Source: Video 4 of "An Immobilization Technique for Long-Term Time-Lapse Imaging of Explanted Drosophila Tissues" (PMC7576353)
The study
The authors hold living Drosophila tissues, dissected from larvae or adults, in low-gelling agarose under culture medium, and test whether cell and tissue behaviour can be filmed for many hours.

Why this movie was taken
It applies the method to the lamina, a part of the developing visual system in the optic lobe. The brain is from a wandering third-instar larva, oriented for a lateral view of the lamina. Cyan is E-Cad::GFP, which localises to epithelial adherens junctions; with it the authors distinguish the lamina furrow (the neuroepithelial fold where lamina precursor cells are generated), photoreceptor axons and lamina columns. Magenta is cytoplasmic mCherry driven by R27G05, in lamina precursors and neurons. Single panel, two-photon; printed clock hh:mm:ss, 00:00:00 to 18:25:00; frame interval not stated. Scale bar 20 µm. Added marks: an asterisk for the lamina furrow and brackets for lamina width. The last frames fade to black.

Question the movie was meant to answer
How do the size of the lamina and the position of the lamina furrow behave over time in culture?

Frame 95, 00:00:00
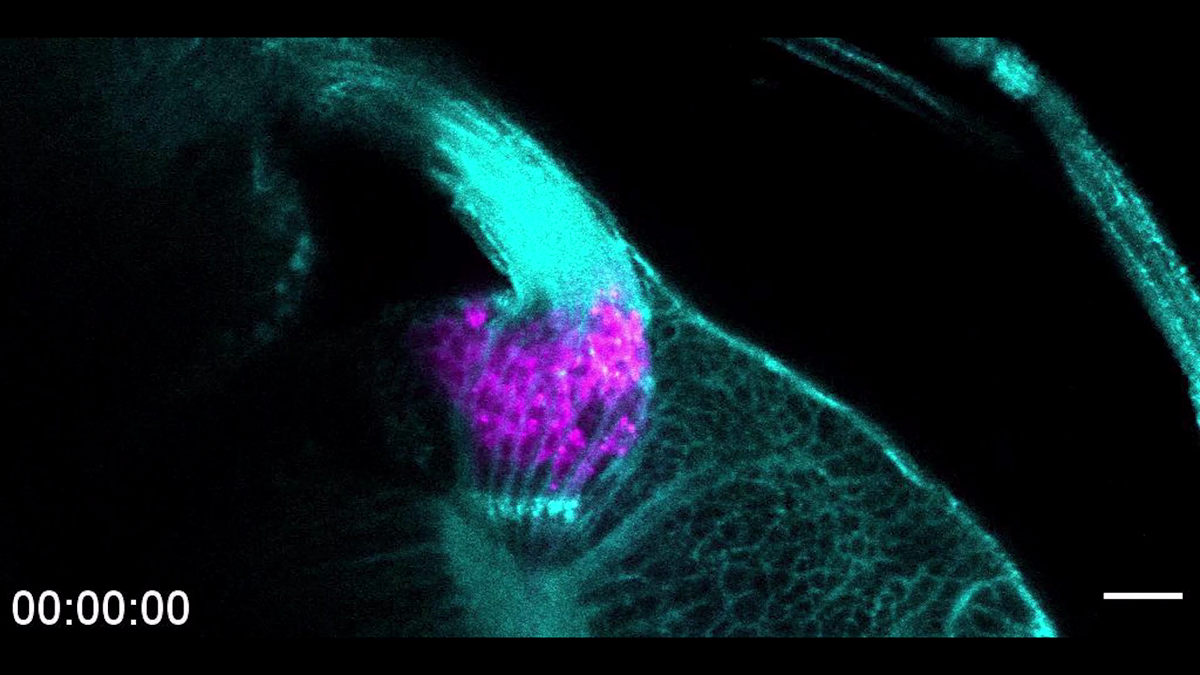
The developing lamina grows by matching target cells to incoming photoreceptor axons. From other work, neuroepithelial cells at the lamina furrow become precursors. Hedgehog delivered by axons from the eye disc drives their last divisions and their assembly into columns, roughly one per ommatidial bundle (PMC9507128). EGF signals, partly relayed by glia, then trigger neuronal differentiation (PMC9507125). New columns form beside the furrow, so the lamina should widen as its source is displaced or consumed. The experiment asks whether lamina width and furrow position keep changing in an explant, which would indicate continued growth.

At the start, the system is already wired and partly built. E-Cad::GFP marks a thick photoreceptor axon bundle arriving through the optic stalk and fanning into thin fascicles between the lamina cells. R27G05-driven mCherry fills a compact population of precursors and neurons about 55–60 µm across, and cells near the strongly labelled edge line up in columns along the axons. Beneath them, a row of E-Cad-rich spots probably marks R1–R6 terminals in the lamina plexus. The large field of unlabelled, E-Cad-outlined cells beyond that edge is probably the lobula plug, which adjoins the older, posterior lamina. The furrow should therefore lie on the opposite side, where labelled cells are dimmest and E-Cad is faint. The tissue looks intact; one frame cannot show whether it is growing.

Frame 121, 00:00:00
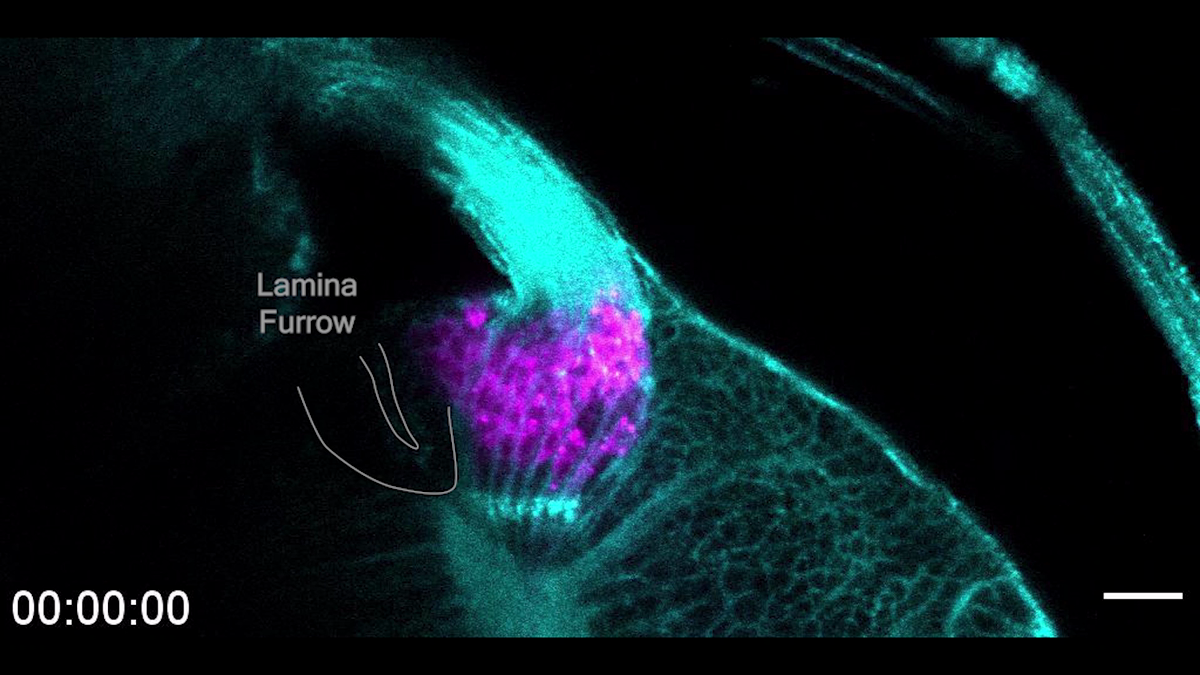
The tissue has not advanced: the clock still reads zero and no cell or axon moves, so lamina growth cannot be judged yet. What the authors' outline adds is the direction of development. The furrow is a deep fold in the dim tissue on the side of the lamina away from the large field of E-Cad-outlined cells. This supports reading that field as the lobula plug, the cell mass that adjoins the older, posterior side of the larval lamina, although no marker here identifies it.

Precursors should therefore enter from the furrow side, with lamina cells getting older across the tissue toward the opposite edge. The R27G05 mCherry fits this, being weaker in cells nearest the furrow and stronger farther away, as if the youngest precursors had only recently switched the driver on; in other work the driver starts in precursors as they leave the furrow (PMC9507128). However, E-Cad::GFP is also faint there, so poorer signal from that region could contribute. If the explant keeps building columns, newly labelled cells should appear at the furrow-side edge.

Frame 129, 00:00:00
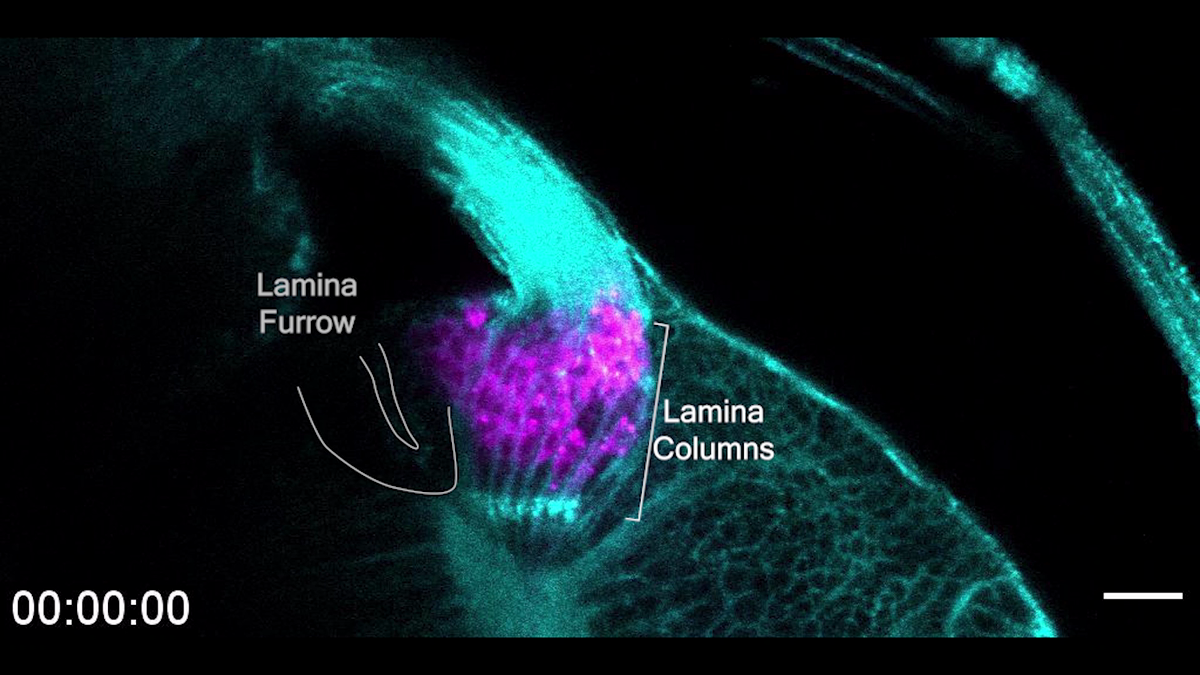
The lamina has not developed further, since the clock still reads zero and every cell and axon keeps its place. The authors' bracket adds the long axis of a lamina column: about 50 µm, from where photoreceptor axons leave the bundle to the row of E-Cad-rich probable R1–R6 terminals. R27G05 mCherry-labelled cells are stacked along the E-Cad-marked fascicles over most of that depth, as expected if each axon bundle serves as the scaffold for one column.

This separates two directions of growth. Adding columns should widen the lamina across the fascicles, from the furrow side to the older edge, whereas adding or enlarging cells within columns would lengthen them. Width is therefore the better readout of new assembly, although tissue stretching could also change it. In the oldest columns, a weakly labelled gap separates brighter cells above and below; it may hold glia or cells with little driver activity, but one optical plane cannot tell.

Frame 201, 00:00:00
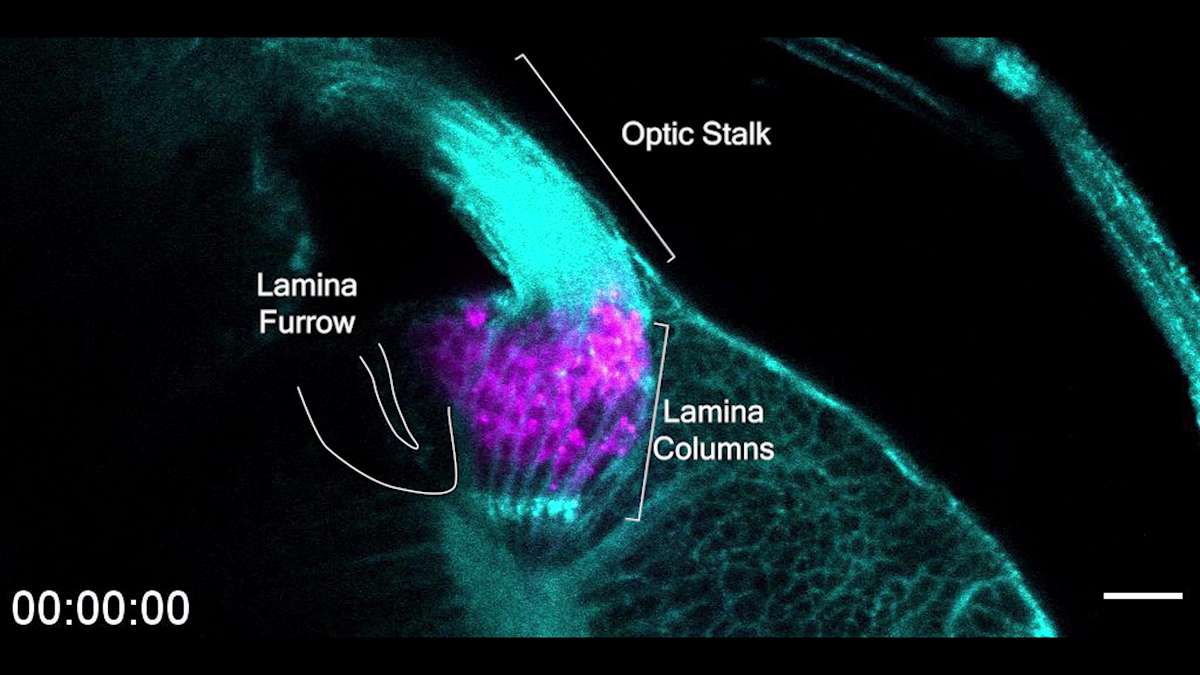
The lamina is still at time zero and no cell or axon has moved, so growth cannot yet be assessed. The authors' label confirms that the thick E-Cad::GFP-rich bundle is the optic stalk, the route by which photoreceptor axons reach the brain. About 65 µm of it is marked, and it fans out directly onto the R27G05 mCherry-labelled cells. The stalk itself lacks mCherry, as expected if its axons come from the eye rather than the lamina lineage.

This connection matters because, in intact larvae, the eye disc adds a row of ommatidia roughly every two hours, and each new set of axons brings Hedgehog to waiting precursors. Continued column assembly in culture may therefore depend on a living eye disc as well as the furrow. The disc cannot be identified here, so its attachment remains unknown. The E-Cad signal is saturated in the stalk, so added axons would be hard to detect there; the lamina's furrow-side edge is the better place to look.

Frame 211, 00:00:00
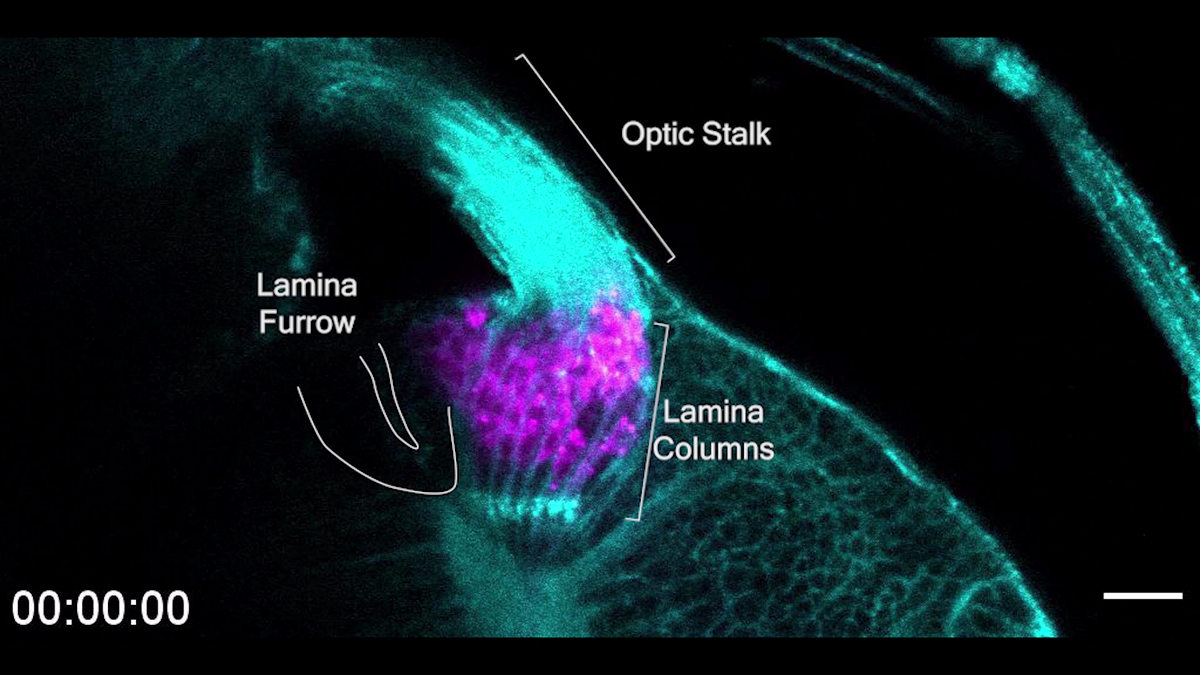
The lamina shows no new biology here: the clock still reads zero, and the R27G05 mCherry-labelled cells and E-Cad::GFP-marked axons are unchanged because this is the same recorded moment held on screen. The stillness therefore cannot tell us whether the explant is healthy, or whether precursors are dividing or joining columns.

The complete annotated anatomy does set the baseline for testing growth. The furrow, stalk and columns share one optical plane, so the path from precursor source to axon-bound column can be followed together. If the furrow keeps supplying cells that assemble into columns, the labelled population should broaden while the furrow is displaced relative to the older lamina edge. If the whole brain merely drifts, the furrow, columns and neighbouring probable lobula plug cells should shift together, without the lamina widening.

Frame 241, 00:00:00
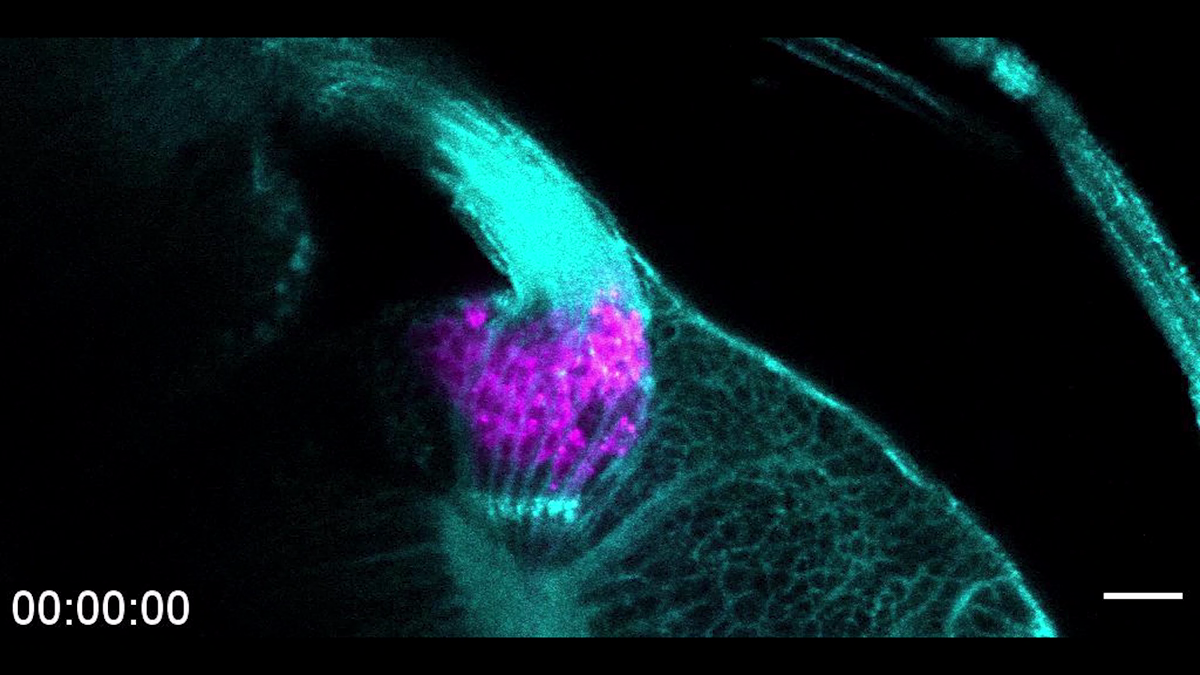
The lamina has still not advanced: the clock reads zero and every mCherry-labelled cell and E-Cad::GFP-marked fascicle keeps its place, so nothing can yet be said about precursor production or column assembly.

With the outlines gone, the furrow is only barely traceable from its own E-Cad::GFP, whereas the axon fascicles, the row of probable R1–R6 terminals and the neighbouring probable lobula plug cells are clear. Neuroepithelial cells normally concentrate E-Cad in their apical adherens junctions, so the faintness probably reflects the poor signal on that side of the tissue more than an absence of junctions, though this plane cannot prove it. Furrow movement may therefore be easier to infer from the neighbouring edge of the R27G05-labelled population, but that edge could also shift if cells simply switch the driver on, without any displacement of the fold.

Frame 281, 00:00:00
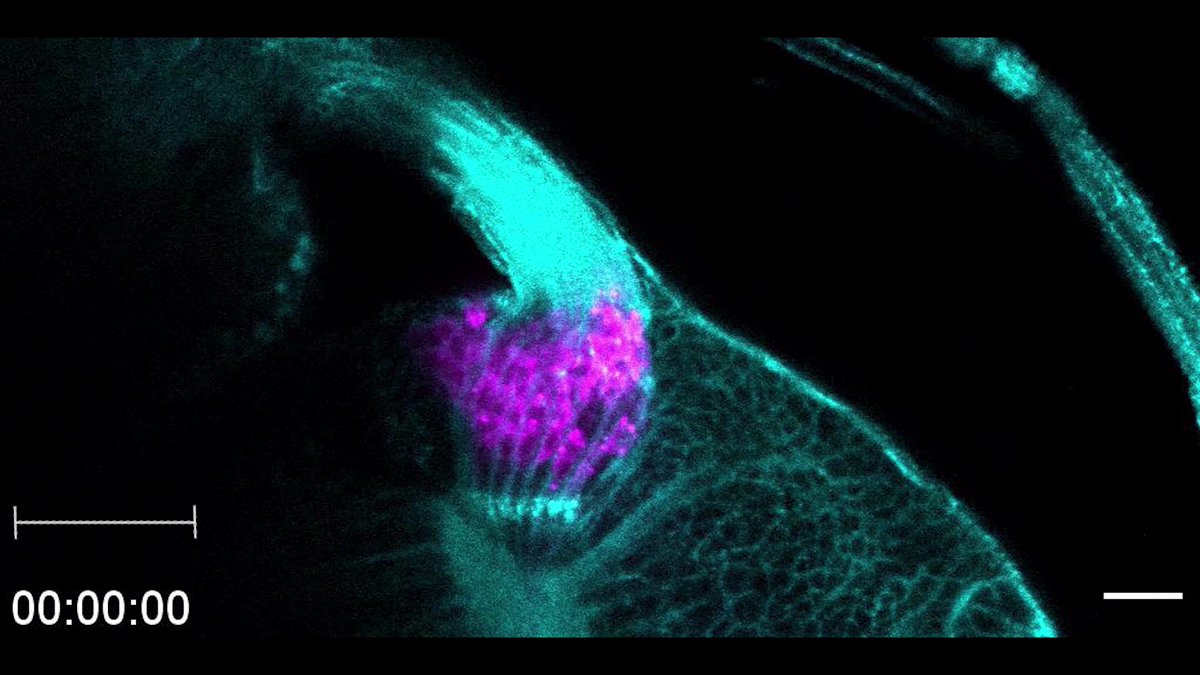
The lamina is still at time zero. No mCherry-labelled cell, fascicle or neighbouring cell has moved, so column assembly cannot be judged yet.

The authors laid a bracket across the columns and then set it aside, unchanged in length, as a record of the starting width: about 46 µm. That is narrower than my 55–60 µm for the whole R27G05-labelled population because it spans the lamina at one mid-column depth. Depth matters because the lamina tapers: its fascicles converge from the broad cell-body layer onto a row of probable R1–R6 terminals that is bright for about 25 µm and continues for a few micrometres toward the furrow as dimmer spots. About six fascicles reach this row, roughly 5 µm apart, so spacing can later separate new columns from stretched old ones. Widths must be compared at the same depth.

At the intact-animal rate of about one ommatidial row every two hours, 18 hours could add roughly nine column rows, enough to widen the lamina clearly. Little widening would suggest stalled axon arrival, precursor supply or assembly, or tissue compaction offsetting the additions.

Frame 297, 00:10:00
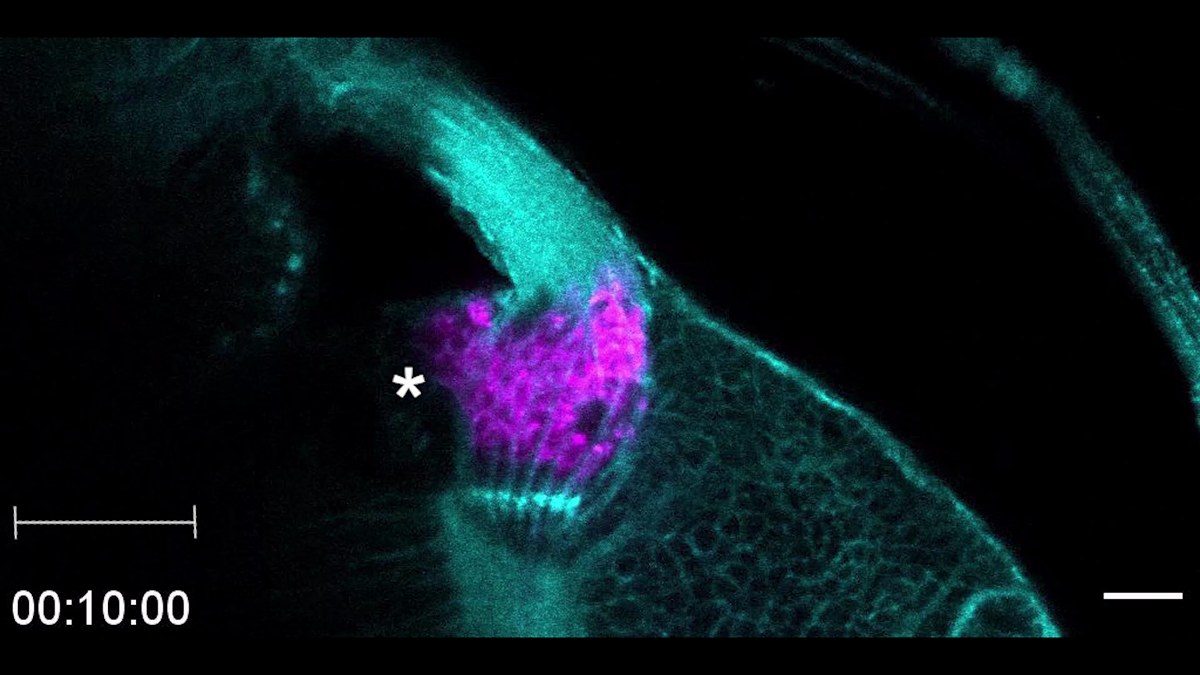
The lamina now enters its first recorded ten minutes, too short for column assembly: at about two hours per ommatidial row, less than a tenth of a row would arrive. The furrow-side edge of the R27G05-labelled cells stays almost in place, beside the asterisk that now marks the furrow.

The row of probable R1–R6 terminals keeps its length of about 29 µm, but the dim terminals nearest the furrow brighten, and labelled cells at the oldest edge reach farther up beside the stalk. Individual cells also look rearranged. The explant has probably settled or tilted slightly in the agarose, bringing neighbouring terminals and cells into the optical plane.

E-Cad::GFP dims unevenly. It falls in the stalk, the probable lobula plug and a separate nearby tissue, but hardly changes in the terminals or in the fibre mass beneath them, probably the medulla neuropil. Uniform bleaching would not spare these, so a change of plane or of light path is likelier, although local loss of E-Cad cannot be excluded. The fascicles remain ordered, so the columns' scaffold is intact, and changes of a few micrometres cannot count as growth.

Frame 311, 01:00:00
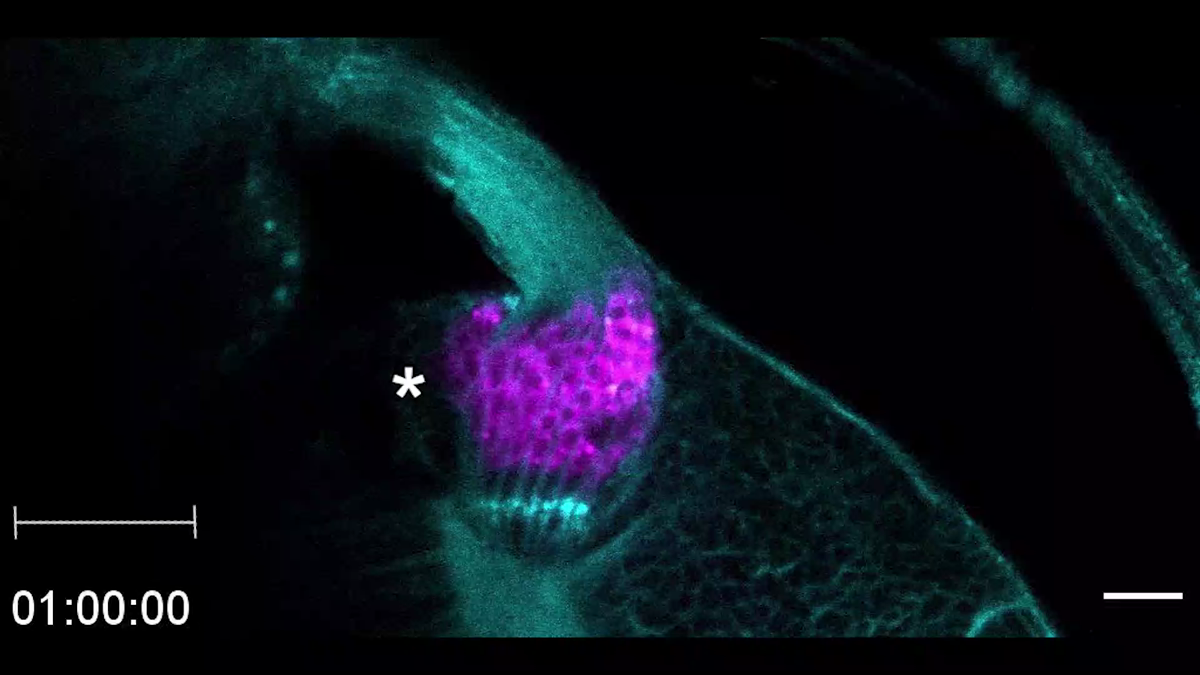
The lamina keeps its architecture through its first hour without detectably adding columns. That is expected, since fifty minutes covers less than half of an ommatidial row at the intact-animal rate. The row of probable R1–R6 terminals still spans about 28 µm, with about six ordered fascicles reaching it some 5 µm apart.

The lamina cells and terminals drift gradually by about 2–3 µm away from the furrow side. The R27G05-labelled edge beside the furrow retreats slightly farther, probably because faint cells there leave the optical plane. Growth should push that edge toward the furrow.

The labelled cells now resolve as rounded bodies with dark centres, probably nuclei that take up less of the cytoplasmic mCherry. The weakly labelled gap in the oldest columns stays open as a local pocket, not a continuous layer. E-Cad::GFP falls by roughly half in the stalk and in the probable lobula plug, yet drops only slightly in the terminals and the fibre mass beneath them, and mCherry stays strong. This uneven loss fits a changed plane or light path better than general bleaching, widespread junction loss or cell death.

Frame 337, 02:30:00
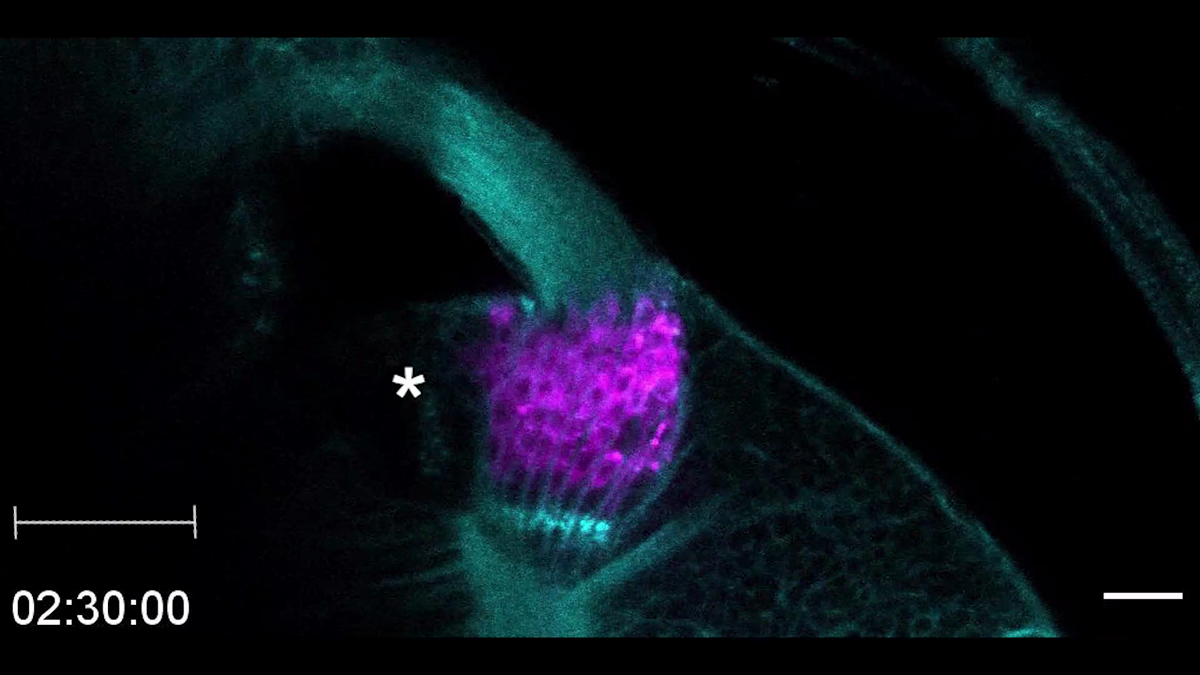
The lamina is displaced rather than clearly enlarged. The R27G05-labelled cells and terminals move steadily about 5–6 µm away from the furrow side, but labelled width stays near 50 µm at mid-depth, the terminal row near 27 µm, and about six fascicles still reach it. The faint E-Cad::GFP at the furrow shifts the same way by a few micrometres. Since a growing lamina could also push its older columns away from the furrow, I was too strict in expecting growth to advance the furrow-side edge.

The stalk junction moves less and the terminal row tilts by several degrees, so the tissue is probably rotating or deforming. The fibre tract that runs from beneath the terminals toward the probable lobula plug was present from the start; it now stands out because the cells around it have dimmed.

At the older edge, mCherry strands now run along fascicles toward the terminals, perhaps lamina neurites. The unlabelled gap stays open, so it is a persistent pocket. Compact bright mCherry spots sit beside it, as some did at the start; these could be dying surplus precursors, known from other work (PMC9507125), or cross-cut processes.

